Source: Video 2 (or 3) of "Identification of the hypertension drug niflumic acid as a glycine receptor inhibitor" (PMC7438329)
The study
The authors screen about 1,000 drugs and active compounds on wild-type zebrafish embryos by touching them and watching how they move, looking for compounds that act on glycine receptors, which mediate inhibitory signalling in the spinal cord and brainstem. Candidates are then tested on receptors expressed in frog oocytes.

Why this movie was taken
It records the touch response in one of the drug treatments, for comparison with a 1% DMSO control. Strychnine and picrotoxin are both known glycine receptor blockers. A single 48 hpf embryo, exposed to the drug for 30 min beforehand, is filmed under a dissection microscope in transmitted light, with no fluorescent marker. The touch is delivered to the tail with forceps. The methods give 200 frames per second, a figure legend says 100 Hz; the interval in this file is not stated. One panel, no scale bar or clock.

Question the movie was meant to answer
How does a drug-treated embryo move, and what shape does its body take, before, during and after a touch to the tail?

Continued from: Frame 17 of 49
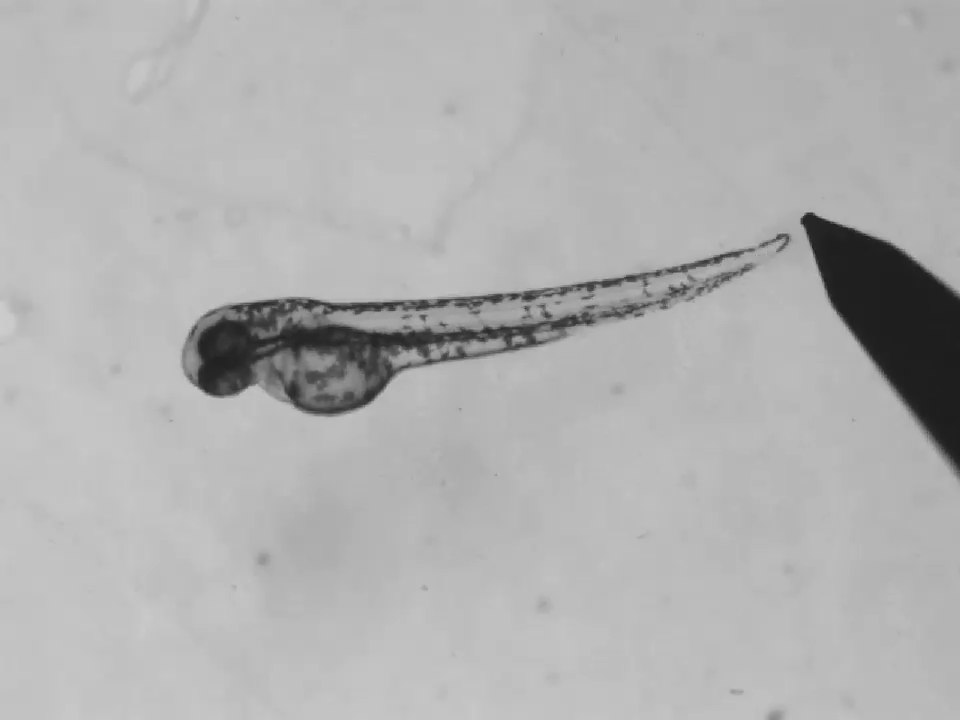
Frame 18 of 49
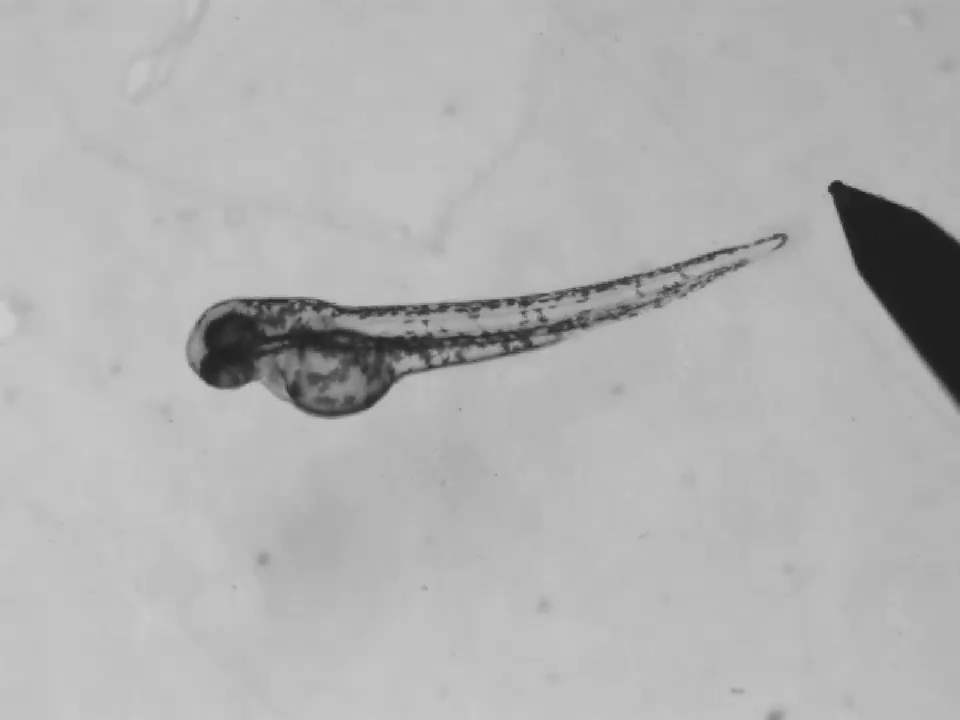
The embryo's own muscle has very probably begun to contract, giving the first motor output to the touch. The forceps have withdrawn well clear of the tail, yet the head tips dorsally and moves tailward, the mid-trunk and tail move headward, and the front trunk and yolk sink a little ventrally. The ends draw together by a little under 2% of body length. The melanophores close up along the trunk, by roughly 4% from behind the head to just past the yolk extension and most toward the head, but hardly at all in the tail. Elastic recoil of the tail would not do this, nor lift the head at the far end of the body.

Motor neurons along the trunk are therefore probably firing, driven by the touch signal through hindbrain or spinal circuits. A dorsal arch with shortening fits both flanks pulling together, as expected with weakened crossed glycinergic inhibition. The change is still small, however, and a one-sided bend toward or away from the viewer, with slight rolling, could look similar. A trunk that grows deeper as it shortens would favour co-contraction.

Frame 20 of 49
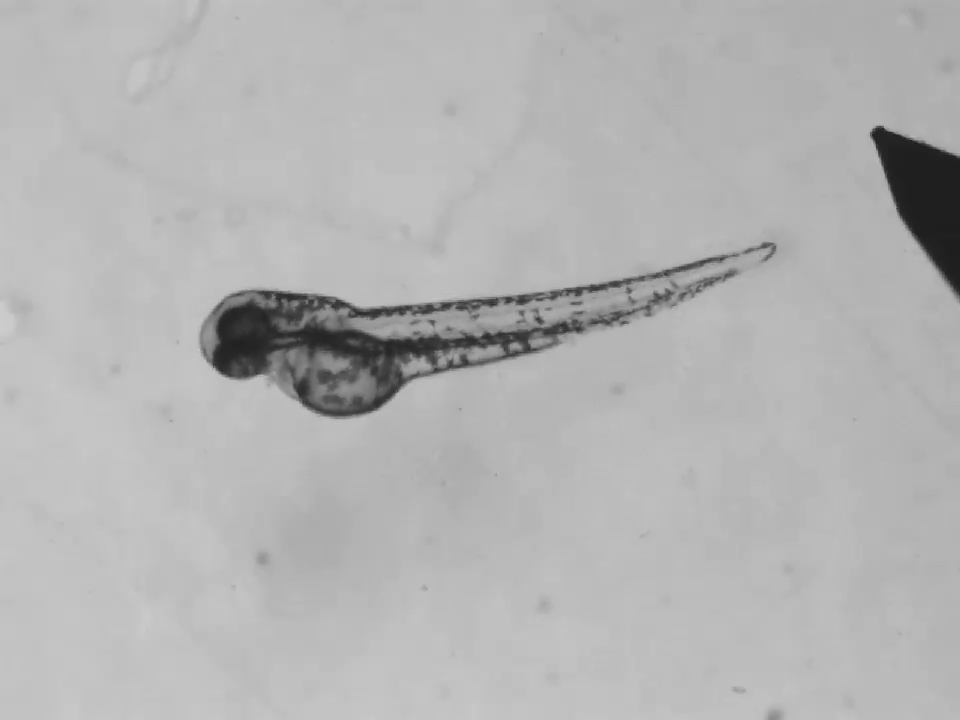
The embryo is now clearly contracting its own muscle, so the onset proposed at frame 18 was real. With the forceps clear and still withdrawing, the head moves tailward and the tail tip headward while the mid-trunk barely moves. The head-to-tail distance falls by almost 5% over both frames, leaving it about 7% below rest. Ends converging on a still middle suggests pull along much of the axis, whereas a tug or drift would carry the body one way. The trunk melanophores are now about 11% closer together than at rest, and the trunk has become about 5% deeper.

The tail's forceps-made curve flattens, yet the back of the head lifts and a notch deepens where it meets the trunk. Elastic recoil could explain the flattening but not the shortening. Probably motor neurons on both sides are firing together because crossed glycinergic inhibition is weak, compressing and thickening the trunk. It also shows that the drug has not paralysed the fish. A one-sided bend in depth would foreshorten the body but should not deepen it, so co-contraction is favoured; a slight roll could add to the apparent depth.

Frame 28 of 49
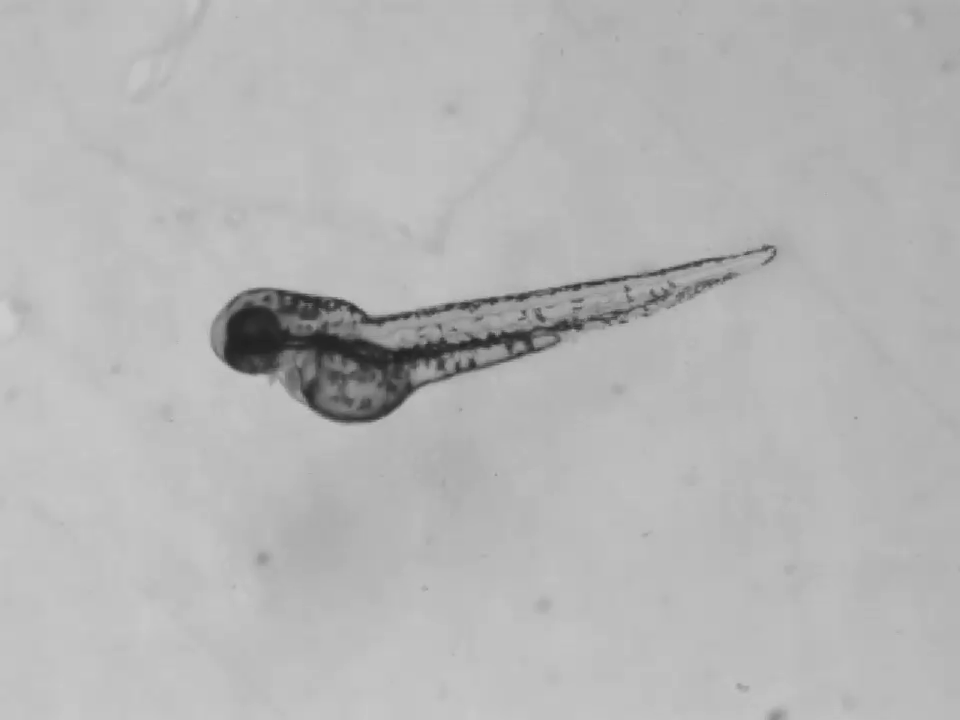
The embryo's trunk shortens a little further, then holds, as expected if muscle on both flanks is pulling against the notochord at once. Nearly another 2% comes off the body length, mostly by about frame 24, and the body stays short through frame 28. The melanophores show where the shortening lies: from behind the head to just past the yolk extension they now sit about 14% closer together than at rest, while the tail behind has shortened little. The same stretch of trunk is about 10% deeper, as muscle of constant volume should be when it shortens. The yolk closes on the end of its extension, and the notch behind the head deepens.

The tail is nearly straight, with no large bend or reversal although the forceps have left. Thickening without bending strengthens co-contraction over a one-sided bend in depth, and probably reflects motor neurons firing on both sides because crossed glycinergic inhibition is blocked. The two eyes now overlap as one, so the head has rolled slightly. Roll may exaggerate the notch and some of the added depth, but should not shorten the body. The plateau suggests sustained firing, though slow relaxation could contribute.

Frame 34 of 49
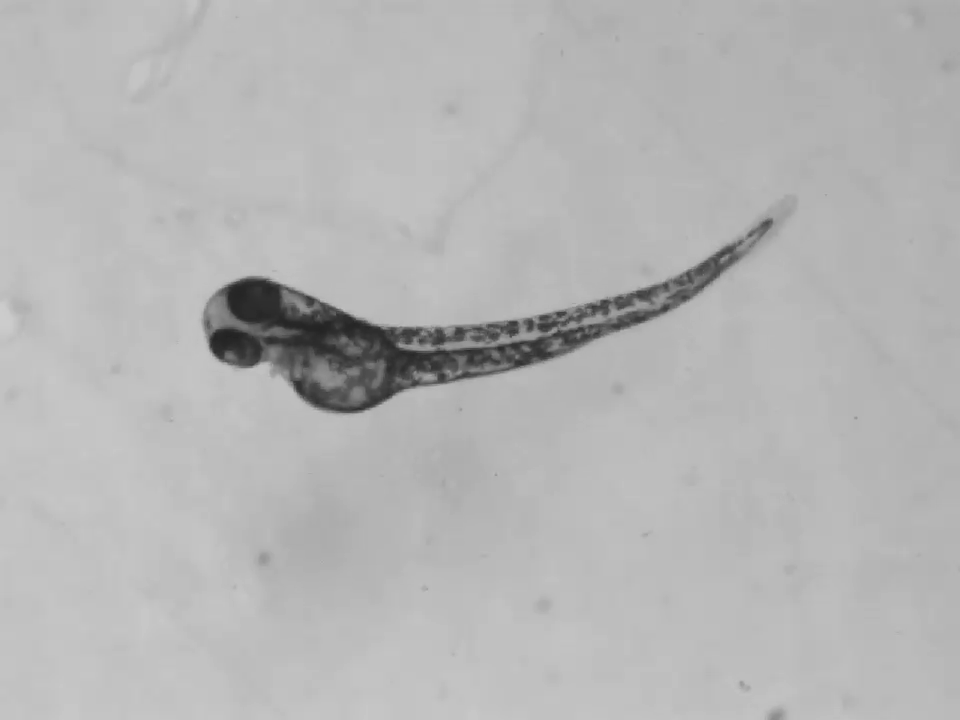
The embryo's trunk now bends and rolls as the compressed posture gives way. The tail swings dorsally from frame 29, curving most near the end of the yolk extension and peaking around frames 31–32. The curve then moves tailward, reaching the middle of the tail by frames 33–34 while the trunk in front straightens. The trunk lengthens again as it bends, recovering about half of its lost length by frame 34, so the co-contraction has probably eased.

The bend starts dorsally while the fish is still nearly side-on, fitting dorsal muscle on both sides outpulling ventral muscle. From about frame 31 the eyes separate and the pigment bands change aspect, revealing a body roll that reaches the tail end last, by frame 33. Once the body has rolled, a left-right bend shows partly in the plane of view, so the later part of this curve may be a one-sided contraction. The roll also smooths the notch behind the head, whose loss therefore measures relaxation poorly.

A curve that travels tailward resembles half of a swimming beat, though release of a compressed, twisting body might do the same. The tail does not swing to the opposite side and the fish travels little. This supports impaired left-right alternation, though it does not exclude weak, asymmetric motor firing.

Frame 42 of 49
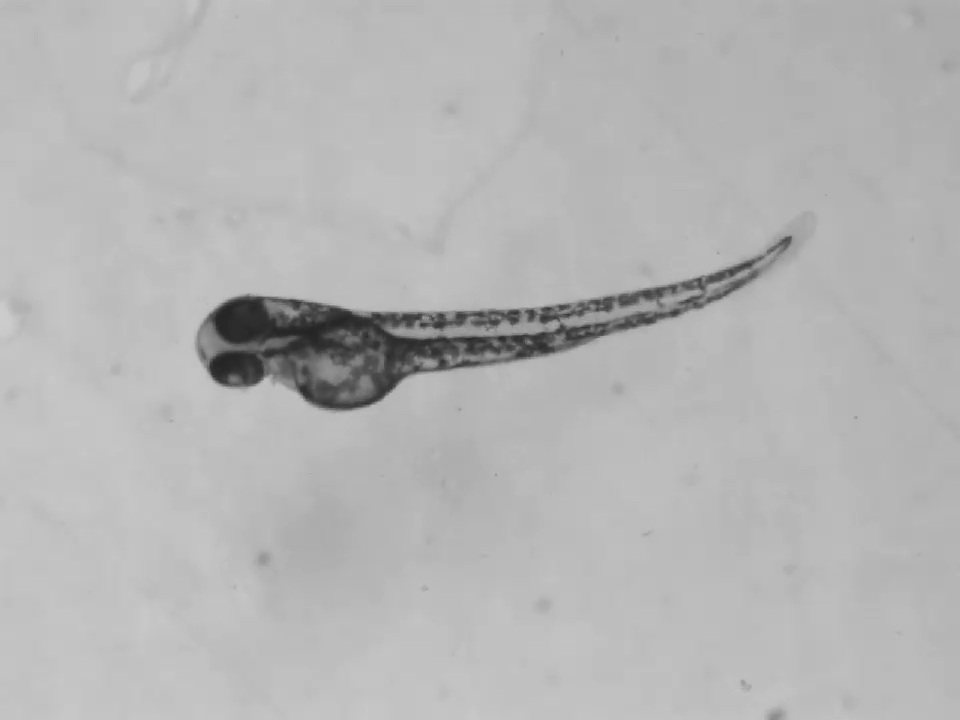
The embryo's muscle is probably relaxing and its trunk returns toward rest. Most of the recovery comes by frame 38: the head drops ventrally into line with the trunk and the trunk straightens. The yolk barely moves as head and tail tip spread apart, widening the gap between them by roughly 5%. Part of that is straightening, so it does not measure muscle lengthening alone, but it supports the easing of co-contraction proposed at frame 34.

The tail does not simply uncurl. It flattens until about frame 35, but its end then curls dorsally again by a few degrees up to frame 40 while the trunk ahead keeps straightening. The curve has thus been passed on to the last part of the tail before it starts to open by frame 42. In larvae, swimming motor bursts pass from head to tail as well as alternating between sides (PMC4183566), so weak firing could still be travelling tailward. A passive unwinding of the rolled, flexible tail against water could look the same.

The tail does not cross to the opposite side and the fish does not swim off, so no alternating beats have followed the first contraction, as expected with crossed glycinergic inhibition blocked. Both eyes remain visible, so the body roll largely persists and probably needs no continuing muscle force.

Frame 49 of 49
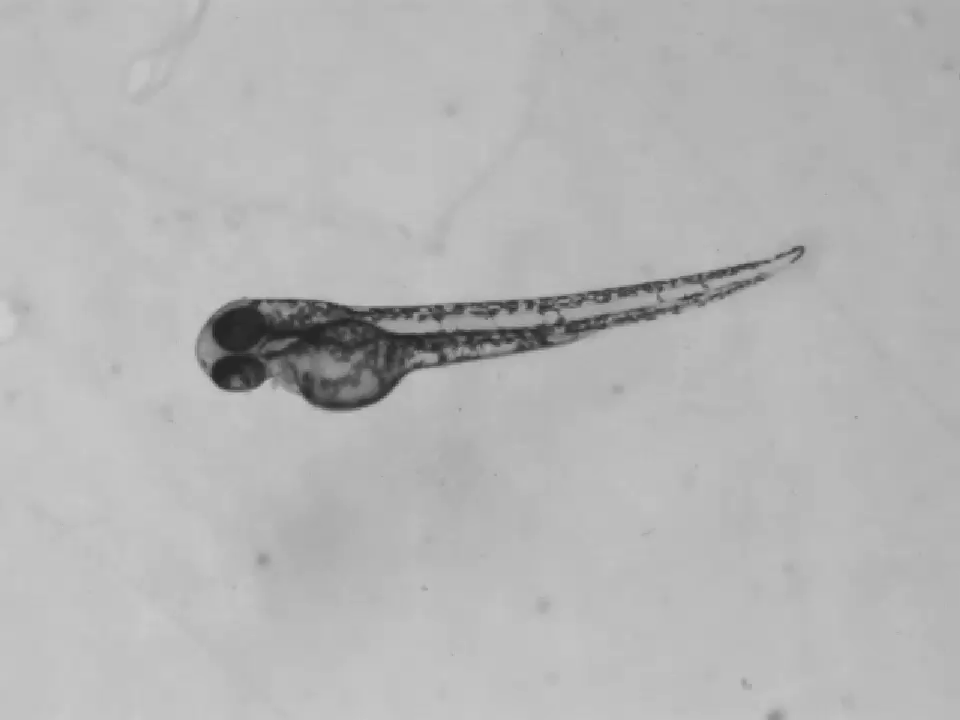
The embryo's trunk is coming to rest, probably because muscle tension is now low enough for elasticity and water drag to dominate. The tail uncurls slowly and a little more gently toward the end while head and yolk barely move, leaving only a shallow dorsal curve. The gap between head and tail tip widens by roughly 2%, mostly through uncurling, and ends within about 2% of its resting value. The distance between the eyes shrinks by about a sixth and a dorsal pigment row lies nearer the back's edge, so the body roll is starting to reverse, probably passively. The small pigment hook at the tail end is visible again with no forceps nearby, so it is probably the tip's normal outline, as suggested at frame 17.

No second contraction or swimming bout follows. One touch has thus produced shortening, one uneven bend that moved tailward, and relaxation, without left-right alternation. That fits blocked crossed glycinergic inhibition, although bilateral firing is inferred rather than recorded. Because both drugs block glycine receptors, this movement does not identify which was used.

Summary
In a zebrafish embryo, Rohon-Beard neurons report touch to spinal and hindbrain circuits, which drive muscle on both flanks. Glycinergic commissural neurons normally silence the opposite side, so the body bends left and right in turn. Here the drug should block that brake. Times are frame numbers, because the interval is unstated.

The embryo lay still and straight until about frame 11, then tilted by under 1% as the forceps closed on the fin fold (12–13). The metal met the tail at about frame 14, bent it passively and towed the body slightly through frame 17. At frame 18 the embryo's own muscle very probably began to contract, and by frame 20 the head and tail had drawn together about 7% below resting distance. Shortening reached roughly 9% by frame 24 and held to 28, with a notch behind the head. From behind the head to just past the yolk extension, melanophores sat about 14% closer together and the trunk was about 10% deeper. From frame 29 the trunk re-lengthened while one dorsal bend began near the end of the yolk extension and moved tailward, and the body rolled. The fish then relaxed to frame 49, nearly full length, slightly curved and still rolled. Simultaneous contraction of both flanks is the best explanation, but it is inferred.

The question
The movie answers the question largely, though not completely. Before touch, the embryo is essentially motionless and straight (frames 1–13). During touch, the forceps lift its tail, with no clear muscle response (14–17). Afterward the trunk shortens, thickens and is notched behind the head (18–28), followed by one dorsal bend with roll that travels tailward (29–40) and final relaxation (41–49). No alternating tail beats or swimming escape appear. The study's 1% DMSO control is very different: it turns its head, bends one way and then the other, and swims out of view about ten frames after its first bend. Bilateral contractions have also been reported in strychnine-treated larvae at 3 days (PMC7029186).

The limits are a single side view of one fish and no view of the two flanks separately. A bend in depth would not thicken the trunk, so it cannot easily explain the shortening, but roll may contribute to the depth and the notch. The movement cannot identify strychnine or picrotoxin.

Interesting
1. The shortening lies in the trunk and nearly spares the tail, although the tail was touched. Trunk muscle may simply be bulkier and stronger, or hindbrain drive may recruit rostral motor neurons most. The location is clear, the cause uncertain. Calcium imaging of motor neurons, with and without a hindbrain-spinal cut, would separate these.

2. The compressed trunk gives way to a dorsal bend and roll, and the bend travels tailward. A weak head-to-tail motor wave may survive without alternation, with dorsal muscle outpulling ventral and unequal left-right force, or a compressed, twisted body may release passively. I am fairly sure of the sequence, unsure of the mechanism. Simultaneous top and side filming with paired left-right muscle recordings would test it.

3. About four frames separate contact with the pigmented tail from the first likely contraction, or up to six if the fin fold was touched first. The control needs about three to four frames from contact to its first movement. If both files share a frame interval, excitatory pathways conduct at near-normal speed and the drug changes the pattern rather than the delay. Confidence is low, because contact and onset are each uncertain by about a frame or more. A timed water jet in control and drug-treated siblings would measure it.

